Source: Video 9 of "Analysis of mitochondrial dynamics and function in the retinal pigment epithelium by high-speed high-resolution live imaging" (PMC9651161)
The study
The authors use fast, high-resolution live imaging to examine mitochondria in the retinal pigment epithelium (RPE), the cell layer beneath the photoreceptors, in primary pig RPE cultures and in freshly dissected RPE flatmounts from pigmented and albino mice.

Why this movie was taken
It is part of the functional imaging of mitochondria in intact mouse tissue. A live RPE flatmount from a wild-type pigmented 129S1/SvlmJ mouse (3 to 5 months old) was stained with TMRE, a dye whose fluorescence rises with mitochondrial membrane potential. One panel, TMRE only, in a "Fire" colour scale: warmer colours mean higher TMRE intensity. Spinning disk confocal with a super-resolution module, 100x objective, 37°C; whether this is a single plane or a projection is not stated. 19 frames, about 10 s apart, for about 3 min; clock at bottom right. Scale bar 1 µm (bottom left).

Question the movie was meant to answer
How is membrane potential distributed between and within individual mitochondria in living mouse RPE, and how do TMRE signal and mitochondrial shape change over time?

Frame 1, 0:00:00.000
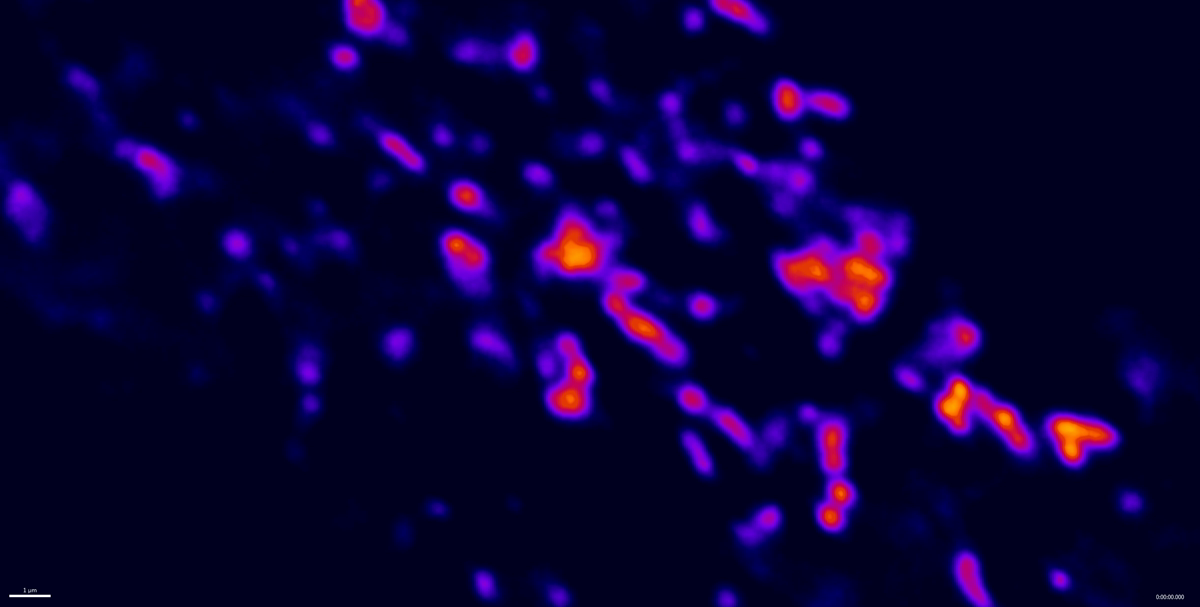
The RPE lives largely on oxidative phosphorylation. In other work it is found to burn lactate and fatty acids supplied by photoreceptors, which spares blood glucose to be passed on to them (PMC5617631), so its mitochondria must hold a steady proton gradient to power transport and the digestion of shed outer segments. Respiratory complexes pump protons out of the matrix, making it strongly negative inside, and ATP synthase spends that gradient. TMRE, a permeant cation, follows the Nernst relation: its matrix concentration rises exponentially with voltage, so a twofold difference in true concentration would need only about 18 mV. The movie asks whether potential is uniform between and along mitochondria, and whether it drifts as they change shape.

At the start, the mitochondria are polarised but unequally so. Most are separate spheres and short rods about 0.5–2 µm long rather than a continuous network, many rods lying along a shared diagonal, perhaps following the cytoskeleton. The strongest TMRE signal sits in a few compact groups and branched or angular bodies, while neighbours a micrometre away hold far less. Single rods also vary along their length, with hot centres or beads. Some of this could be real voltage difference, but stacked organelles, mitochondria lying out of focus and absorption by melanin would also alter brightness. One frame cannot show whether touching mitochondria are fused.

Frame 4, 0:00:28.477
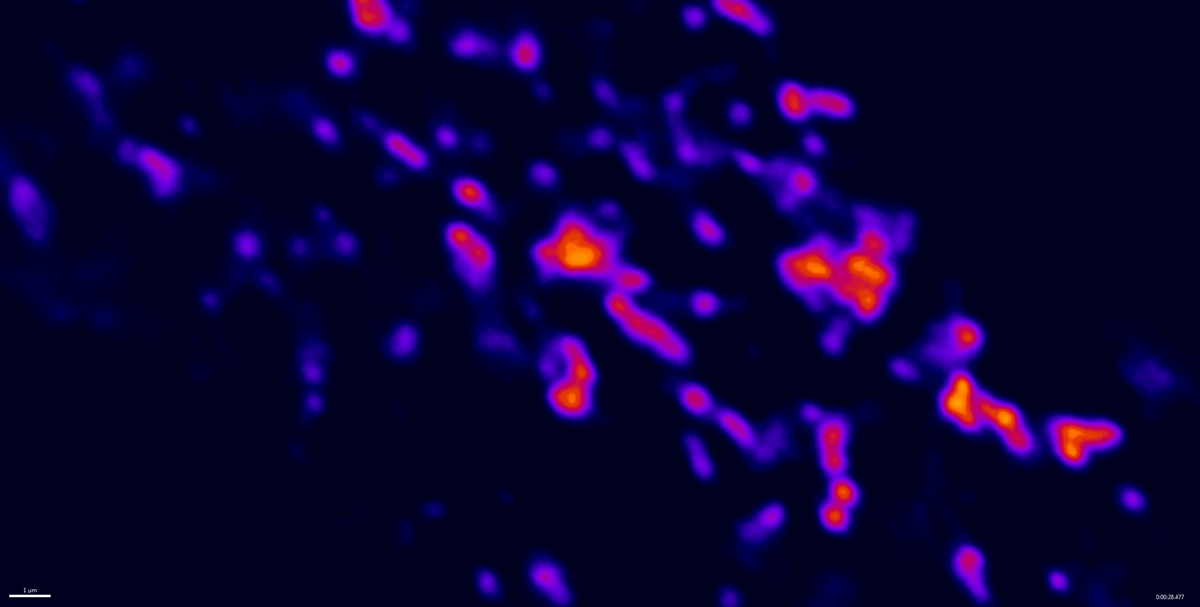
Potential across the population holds over these 28 s: the compact groups and branched bodies keep their strong TMRE signal, dim neighbours stay dim, and the field as a whole loses only about 3%. Proton pumping is therefore probably keeping pace with proton return through ATP synthase and leak. The stable ranking makes rapid flicker a poor explanation for most of the initial inequality, though depth and melanin could still contribute.

A few mitochondria change individually. The sharpest loss is in a short, dim mitochondrion between the rod left of the central angular body and the curved mitochondrion below: its TMRE peak halves within 20 s and then holds. The long rod beside the angular body loses its hot middle within 20 s and becomes more even, while keeping its length. The far-right V dims by about 15%, yet the angular body keeps its hot core. Such unequal changes cannot be whole-field bleaching or dye loss alone; mild local depolarisation or a small tilt out of focus could produce them. At the lower edge a mitochondrion becomes brighter and longer, probably by moving into view or focus.

Most mitochondria barely move, suggesting they are tethered or crowded. The gap between two near the upper right fills in, but contact without fusion would look the same.

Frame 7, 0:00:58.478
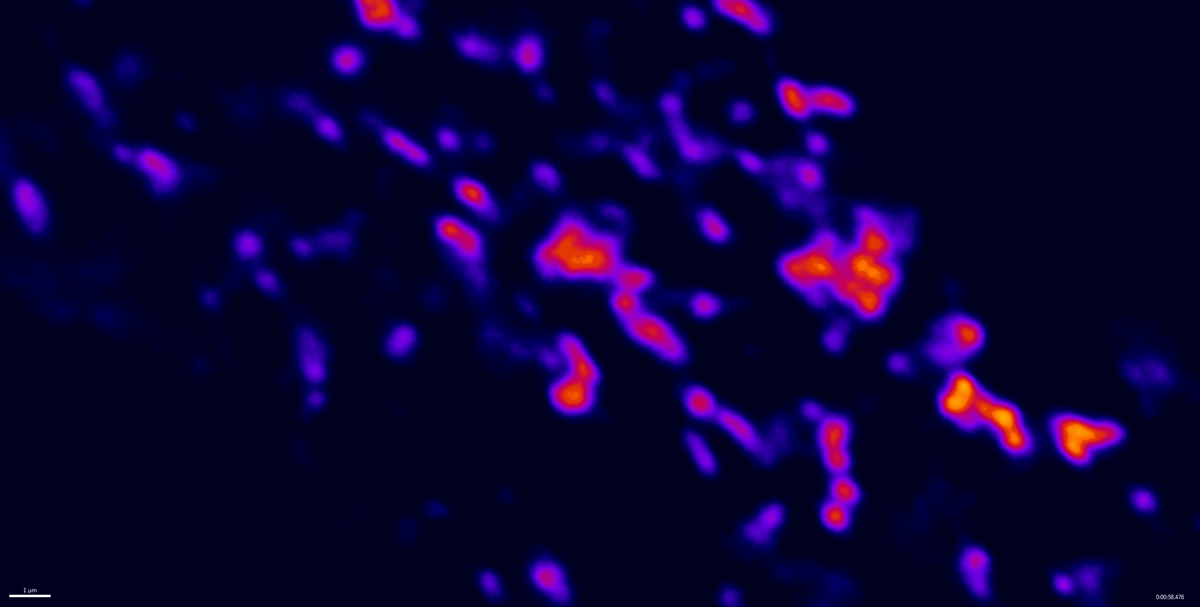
The population stays polarised and keeps its ranking, so proton pumping still balances proton return in most mitochondria, while shape and signal are reworked locally. The long rod beside the central angular body, which had evened out, narrows near its upper end into a small bead and a larger lower body, each with its own TMRE peak. The bridge between them still carries about 60% of the peak signal, so this is constriction, not completed division. Early Drp1-driven fission, often begun where ER wraps the tubule, would look like this, but so would reversible pearling or two touching mitochondria sliding apart.

The angular body's hot core shrinks and dims, while the V-shaped mitochondrion at far right recovers the signal it had lost by 0:28. Opposite changes argue against uniform dye loss; mild local voltage shifts or tilting through focus remain possible. The rod left of the angular body keeps its TMRE peak, but the dim skirt below it thins, so its total signal falls by about 15%; movement of a second, fainter organelle out of focus would do this without depolarisation. The short mitochondrion below, already half faded, draws into a beaded thread toward the curved mitochondrion, probably a thin, weakly stained tubule. Spreading of its dye along a longer, thinner body could explain part of its dimming; fusion is not shown.

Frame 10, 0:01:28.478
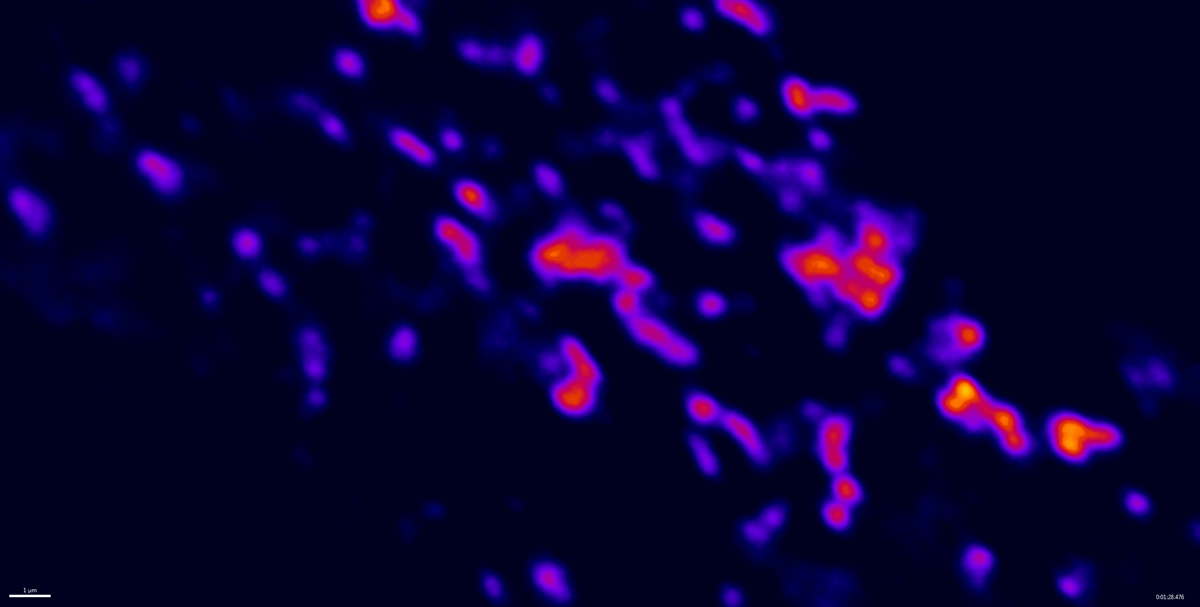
The mitochondria remain polarised with their ranking largely intact, so respiration is still nearly balancing proton return while individual organelles change shape. The constricted rod beside the central angular body does not divide: its lower part lengthens, narrows and dims, while the bridge to the bead persists. The same dye spread through a longer, thinner matrix would look dimmer without any voltage loss, and a stalled constriction leaves reversible pearling as likely as fission.

The angular body flattens. Its TMRE peak stays on the right until 1:18, then within one 10 s step the left lobe becomes the brighter of the two by about 10%, while the body's total signal changes little. If it is a cluster, its members are probably sliding or tilting; a voltage shift inside one continuous matrix would be harder to explain. The notch of the far-right V partly fills, leaving a blunter head with a tail, though it stays as bright as before. At upper left, a bead beside a rod disappears as the rod becomes compact, shortening from about 1.7 to 1.3 µm, suggesting retraction or merging.

The beaded thread near the curved mitochondrion dissolves into haze, so my tubule reading now looks doubtful; passing out-of-focus organelles would fit too.

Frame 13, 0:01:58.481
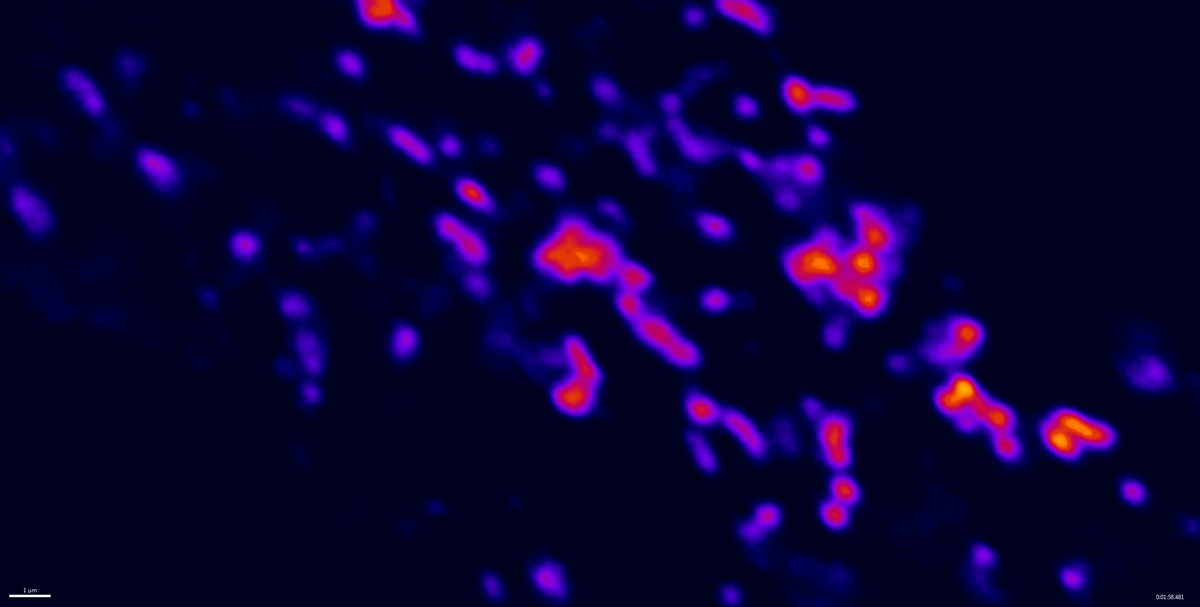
The RPE mitochondria stay polarised in much the same ranking, so the changes here are mainly local movement and shape. The field has lost about 9% of its TMRE signal since the start, a slow decline that bleaching or a slight fall in potential would both explain. Beside the central angular body, the constricted rod's lower part brightens, and its neck thins further at 1:38 before returning to its earlier strength. After a minute without division, reversible pearling now seems likelier than my earlier fission reading.

The rod on the angular body's other side loses its hot upper end, and its faint tail becomes a distinct bead beyond a dim gap. That could be fission, or a second mitochondrion sliding into focus.

Farther left, a small mitochondrion travels about 0.75 µm along the shared diagonal within about 20 s, then pauses near a beaded rod that does not move with it. This fits a short motor-driven run on the cytoskeleton, ending in tethering or crowding; no merger is visible.

The angular body's TMRE peak returns rightward within about 10 s, so its leftward shift was momentary. In the cluster right of it, one elongated bright lobe contracts abruptly to a round one, about 1.05 to 0.6 µm between 1:48 and 1:58. The far-right mitochondrion reopens into a V whose two limbs carry separate peaks. Tilting, or members sliding in a cluster, explains the angular body's reversal better than lasting voltage change.

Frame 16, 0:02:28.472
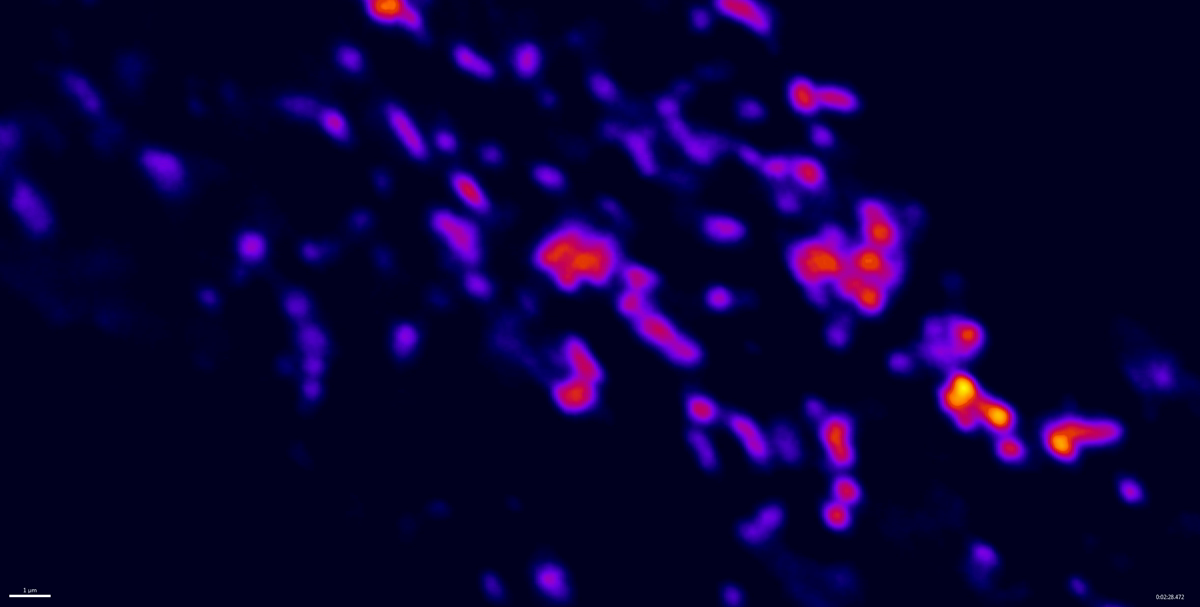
The RPE mitochondria keep their gradient and most of their ranking, but one chain gains signal while the field slowly dims. In the branched body left of the far-right V, the upper segment brightens by about a fifth; the next one starts to rise only after 2:08 and then gains about half, recovering what it had lost since about 1:00. The end bead stays dimmer beyond a narrow neck. Proton pumping outrunning ATP synthase could raise their voltage, but matrix compaction, overlap or movement into focus would also fit. The different timing suggests that the segments are separate organelles in contact, or domains that do not share one voltage; division is not shown.

The angular body's TMRE peak weakens and spreads between lobes, again favouring a shifting cluster. The V-shaped mitochondrion draws into a head with a longer, dimmer tail, its TMRE peak now confined to the head.

Left of the angular body, the rod broadens and dims without its lower bead moving away, so fission looks less likely there. A rod above it pivots about 20° steeper, suggesting loose tethering. Near the lower right, a small mitochondrion loses more than half its TMRE peak in steps over the 30 s; leaving focus or depolarising would look alike. The faint thread beside the curved mitochondrion re-forms by 2:18 and now reaches its lower end, so I was probably too quick to doubt a tubule there.

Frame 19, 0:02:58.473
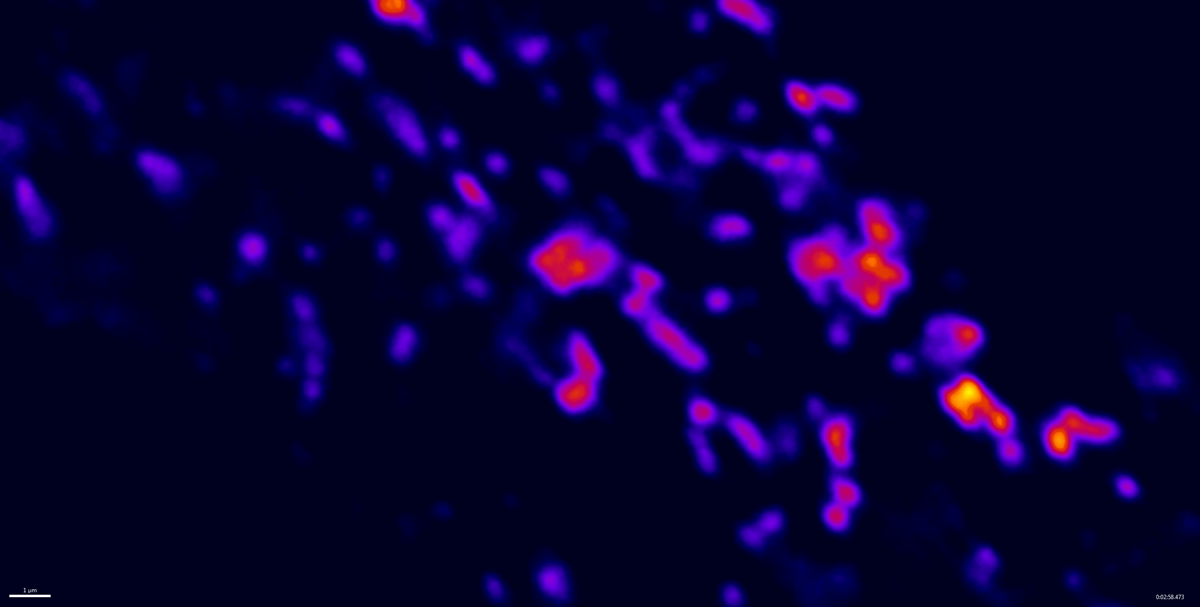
The RPE mitochondria end the three minutes still polarised and in much the same ranking, so proton pumping has broadly matched proton return, without a collapse across the field. The summed TMRE signal has nonetheless drifted down by about 14% since the start, with no general loss of sharpness; bleaching is probable, but a small shared fall in potential cannot be excluded.

Left of the angular body, the broadened rod resolves over about 20 s into a bead and a dimmer, wider body. Its peak has fallen to less than half its starting value, far more than the field. Fission of a depolarising mitochondrion now regains some support, though overlapping organelles sliding apart and out of focus would look the same. The long rod on the other side keeps its bridge, consistent with reversible pearling, while its bead-bearing end draws away from the angular body and the gap between them deepens.

In the chain left of the V, the end bead brightens briefly then dims and the middle segment loses its gain, but the upper segment keeps a broad peak about a quarter above its starting value. The rise was local, not chain-wide. The small mitochondrion that had run along the diagonal now touches the beaded rod, forming one continuous-looking chain; contact and fusion look alike. Above the right-hand cluster, one lobe fades by over a third; local depolarisation or tilting could explain it.

The cluster's rounded lobe re-extends to about 1 µm by 2:38. The V reopens, but its TMRE stays concentrated in one limb, so it has not returned to its starting state. The faint thread beside the curved mitochondrion persists; whether it is connected remains unresolved.

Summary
RPE mitochondria pump protons out of the matrix, and ATP synthase spends the resulting gradient; TMRE follows that voltage exponentially, by the Nernst relation. From 0:00 to 2:58 most of the population stayed polarised, and bright and dim mitochondria largely kept their ranking, so pumping probably kept pace with proton return. Summed signal drifted down by about 14%, probably in large part through bleaching.

Against this near-steady state, individual organelles were reworked. The long rod beside the central angular body narrowed into a bead and a larger body by 0:58, but the two were still joined at 2:58, which suits reversible constriction. The angular body's TMRE peak flipped left for one frame at 1:28, returned within 10 s, then weakened and spread between lobes, as a shifting cluster would. A lobe of the right-hand cluster contracted from about 1.05 to 0.6 µm at 1:58 and re-extended by 2:38. The far-right V became a head with a tail by 2:28 and reopened by 2:58, its signal then concentrated in one limb. In the chain beside it, the upper segment ended about a quarter brighter than it began, while the lower segments rose and fell. The rod left of the angular body lost more than half its peak signal over the movie and resolved into a bead and a dimmer body; fission and overlapping organelles separating look alike.

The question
The movie answers partly. At 0:00, TMRE already differs between mitochondria and along single rods, and the similar ranking at 0:58, 1:28 and 2:58 shows that most of this inequality lasts for minutes. Beyond the slow shared decline, local signal rises, falls and moves over tens of seconds, in opposite directions in different organelles (angular body and chain, 1:58 to 2:28). Shape changes through constriction, contraction, rounding, reopening and short movements; typical net displacement is under 0.3 µm, much of it shared drift. How much is true voltage difference remains open: without a voltage-independent matrix marker, depth information or an uncoupler control, overlap, focus, bleaching and melanin cannot be excluded. Fusion and fission are not established.

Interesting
Just above the chain, a broad, dim mitochondrion keeps one small, eccentric TMRE peak in every frame, without joining the general decline. Cristae in one mitochondrion can hold different potentials in other cells (PMC6856616), so this could be a domain of dense, strongly polarised cristae, or a small mitochondrion lying against a larger one. I favour neither; super-resolution z-stacks with a cristae dye and a matrix marker would separate them.

The constricted rod and the cluster lobe deform and partly or fully recover without clear division. Reversible remodelling might adjust shape without splitting the organelle. I am moderately confident for the rod, less for the lobe and the V, which could be tilting. Fast 3D imaging, photoactivated matrix GFP to test continuity, and Drp1 inhibition would help.

Many rods share one diagonal, and a small mitochondrion ran along it before pausing near 1:58 and later touching a beaded rod. Cytoskeletal tracks could direct both, but most RPE microtubules run apical to basal, with horizontal ones mainly near the apical junctions (PMC8930850), so a tilted cell or actin could matter as much. The alignment is clear, its cause a guess; labelling microtubules and actin, then applying nocodazole or latrunculin, would test it.

